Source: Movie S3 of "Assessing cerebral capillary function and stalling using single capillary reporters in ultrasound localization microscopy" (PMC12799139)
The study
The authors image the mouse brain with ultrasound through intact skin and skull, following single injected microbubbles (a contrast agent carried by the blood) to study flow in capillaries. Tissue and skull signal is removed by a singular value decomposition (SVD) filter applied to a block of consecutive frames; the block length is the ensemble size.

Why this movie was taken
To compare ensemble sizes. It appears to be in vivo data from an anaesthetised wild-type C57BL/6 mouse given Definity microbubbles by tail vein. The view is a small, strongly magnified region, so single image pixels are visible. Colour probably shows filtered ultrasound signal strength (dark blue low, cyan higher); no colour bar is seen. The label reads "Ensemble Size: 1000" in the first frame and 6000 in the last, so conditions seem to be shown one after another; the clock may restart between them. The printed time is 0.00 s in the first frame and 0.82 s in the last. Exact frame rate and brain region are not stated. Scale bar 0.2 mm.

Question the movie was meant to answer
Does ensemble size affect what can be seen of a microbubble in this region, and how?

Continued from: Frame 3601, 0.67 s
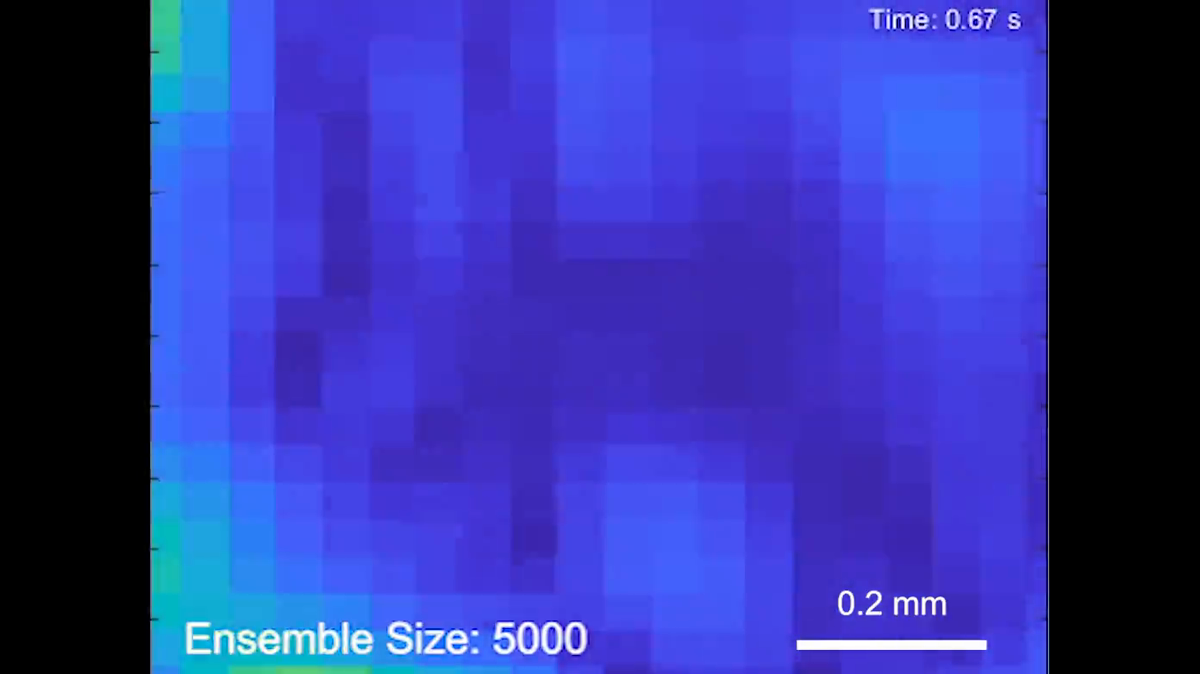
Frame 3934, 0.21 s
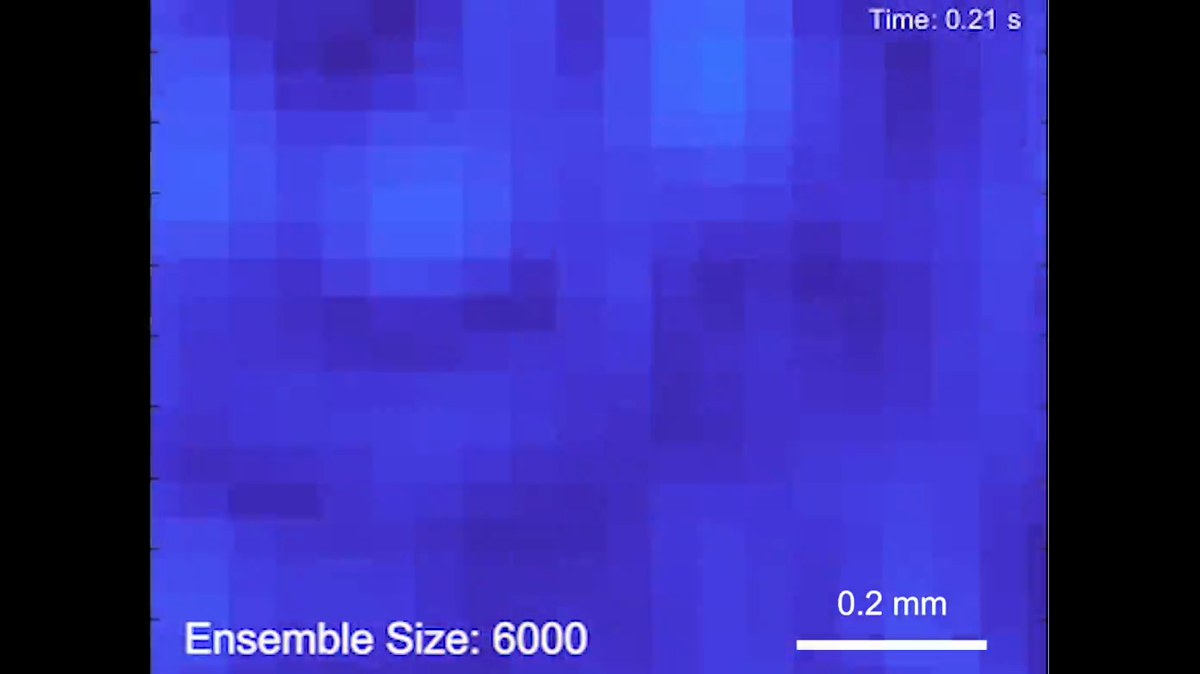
Blood has probably carried the main microbubble beyond this patch: the strong edge echo at 0.67 s, which may be that bubble or one in a neighbouring vessel, is gone by 0.73 s. The second patch I thought might be a copy of the main echo, or noise, gives no clear path. It flickers near its old position to 0.70 s and is replaced by weak patches on either side by 0.73 s, so noise is now the likelier reading.

As 6000 frames begins, the middle again holds no persistent bubble through 0.15 s, so the longest block reveals no lodged bubble there. Modest echoes appear at one edge at about 0.07-0.08 s and again at about 0.14-0.15 s. Between them, at 0.09-0.13 s, that edge is near background, so they do not show one bubble creeping along a capillary; separate brief passages or noise would fit.

By 0.21 s two faint patches, about 0.35-0.4 mm apart, are present. One sits where the early passage began at this clock time in earlier replays, so it is probably that bubble arriving, though it does not yet show a path. The slow phase is still to come.

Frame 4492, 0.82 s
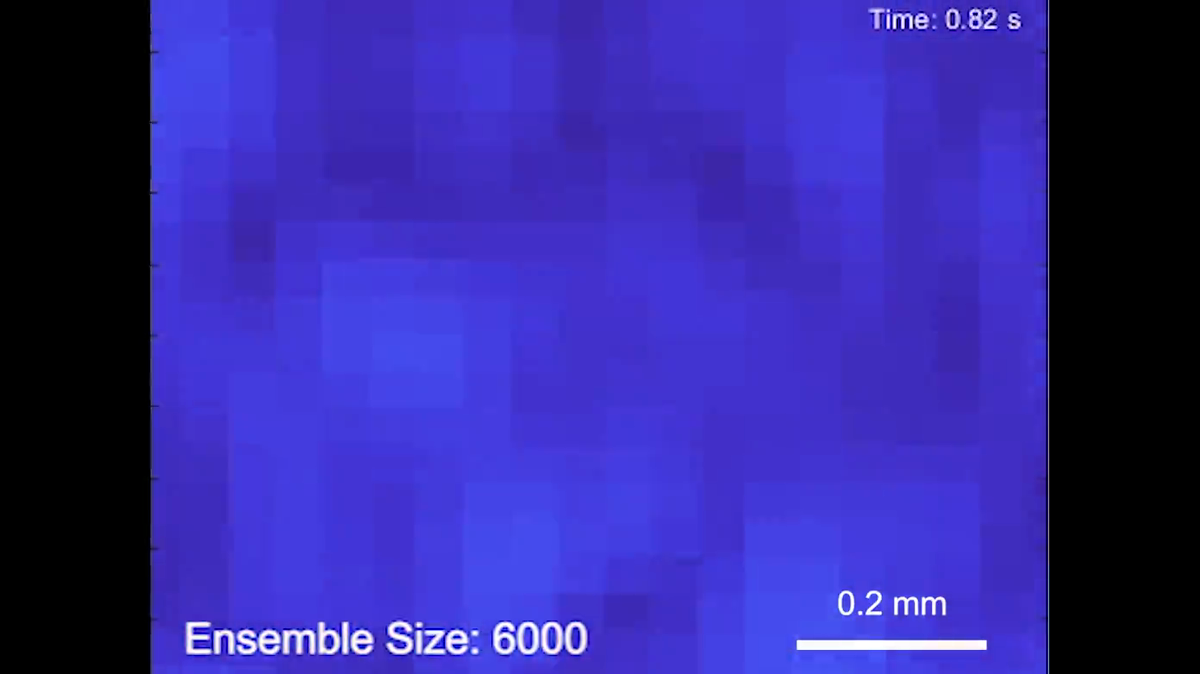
Plasma most likely delivers the main microbubble fast, carries it slowly through a capillary stretch near the middle, then sweeps it into faster blood. If the clock is real time, the early bubble crosses the far side by 0.24 s, and the main echo enters at 0.25 s and runs in at over 10 mm/s to 0.29 s. It turns back slightly at about 0.32-0.35 s, then moves only about 0.06 mm from 0.36 to 0.47 s, near 0.5 mm/s and within usual capillary flow. From 0.51 s it travels about 0.4 mm to the edge by 0.62 s, near 4 mm/s on average, as expected in a collecting venule. By 0.72 and 0.82 s the patch is near background, so the blood has probably cleared the bubble.

A newcomer enters at 0.46 s, takes nearly the same course and merges with the slow echo by 0.50 s. The companion stays 0.2-0.27 mm away as the path turns, again favouring one distorted echo.

With 6000 frames the slow phase stays clear throughout, including at 0.42-0.45 s. Across the replays, 1000 frames loses the bubble then, 2000 leaves a trace, 3000 to 5000 keep it weak but distinct, and 6000 keeps it brightest. Noise and fast phases look alike at all sizes, so display scaling is an unlikely cause. A longer stall remains untested here.

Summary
Blood carries sparse microbubbles through this patch of mouse brain. Fast arterioles feed narrow, slow capillaries, which drain into faster venules, and each bubble's speed reports local plasma flow. Six ensemble sizes replay one stretch of about 0.8 s, so the movie shows the same bubbles refiltered rather than six deliveries. Speeds assume the clock is real time.

A fainter bubble enters at about 0.20 s, crosses one side at roughly 10 mm/s and leaves by about 0.25 s. The main bubble enters at the opposite edge at about 0.25 s at over 10 mm/s, and brakes to about 5 mm/s by 0.31 s. It turns back slightly at 0.32-0.35 s, then creeps at about 0.5 mm/s until about 0.48 s, as expected in a capillary: red cells there average about 0.7 mm/s in awake mouse cortex [PMC6636997]. A newcomer runs in at 0.46-0.50 s and merges with it. From about 0.51 s the echo moves off at about 2 mm/s, then at up to 10 mm/s, leaving the middle by 0.60-0.65 s, probably into a venule. The middle is near background afterwards, apart from brief flickers. The vessels are not resolved, so their types are inferred from speed.

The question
Yes, in this region ensemble size affects whether the microbubble can be seen while it is slow, and has little effect while it is fast. Entry and exit are about equally bright at every size. Around 0.42-0.45 s, when the bubble creeps, its display brightness above background, relative to its level at 0.52-0.56 s, is near zero at 1000 frames, about a third at 2000, just over half at 3000, about 60% at 4000 and 5000, and about 80% at 6000. At 1000 frames it is lost in noise there, so a tracker would probably break the path in two. The noise in quiet periods is much the same at every size, so display scaling is an unlikely explanation. A longer block probably separates slow motion from tissue better; gains are largest up to 3000 but do not clearly end. This is one event without independent ground truth. A longer stall is not tested here, but in the companion movie from an LPS-treated animal a short ensemble loses a nearly motionless bubble for part of its hold while a long one keeps it.

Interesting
First, the bubble slows, turns and speeds up within about 0.3 s, in the same way at every size. This could be a complete arteriole-to-venule passage through a short capillary path. I am confident in the speed profile, less in the vessel types, because motion through the slice thickness looks slow. Volumetric ultrasound or two-photon angiography of the same vessels could test it.

Second, the dip at 0.41-0.46 s becomes shallower as the block grows. The same bubble is being replayed, so most of the dip is probably filtering rather than departure. The earlier dimming at about 0.30 s is equal at all sizes, so it is more likely real, such as drift within the imaging slice. Confidence is fairly high for the first and moderate for the second. A simulated bubble of known path and brightness would test both.

Third, the newcomer takes nearly the same course as the main bubble, within about 0.1 mm and at 10-16 mm/s, about 0.2 s later. The two may share a feeding vessel, and the bubble that leaves could be either one or both. Confidence is low, because their echoes merge. The companion echo, in contrast, keeps a fixed offset of about 0.22 mm whichever way the main echo travels, so it is probably a distorted copy. Higher-resolution volumetric tracking at lower bubble doses could settle both.

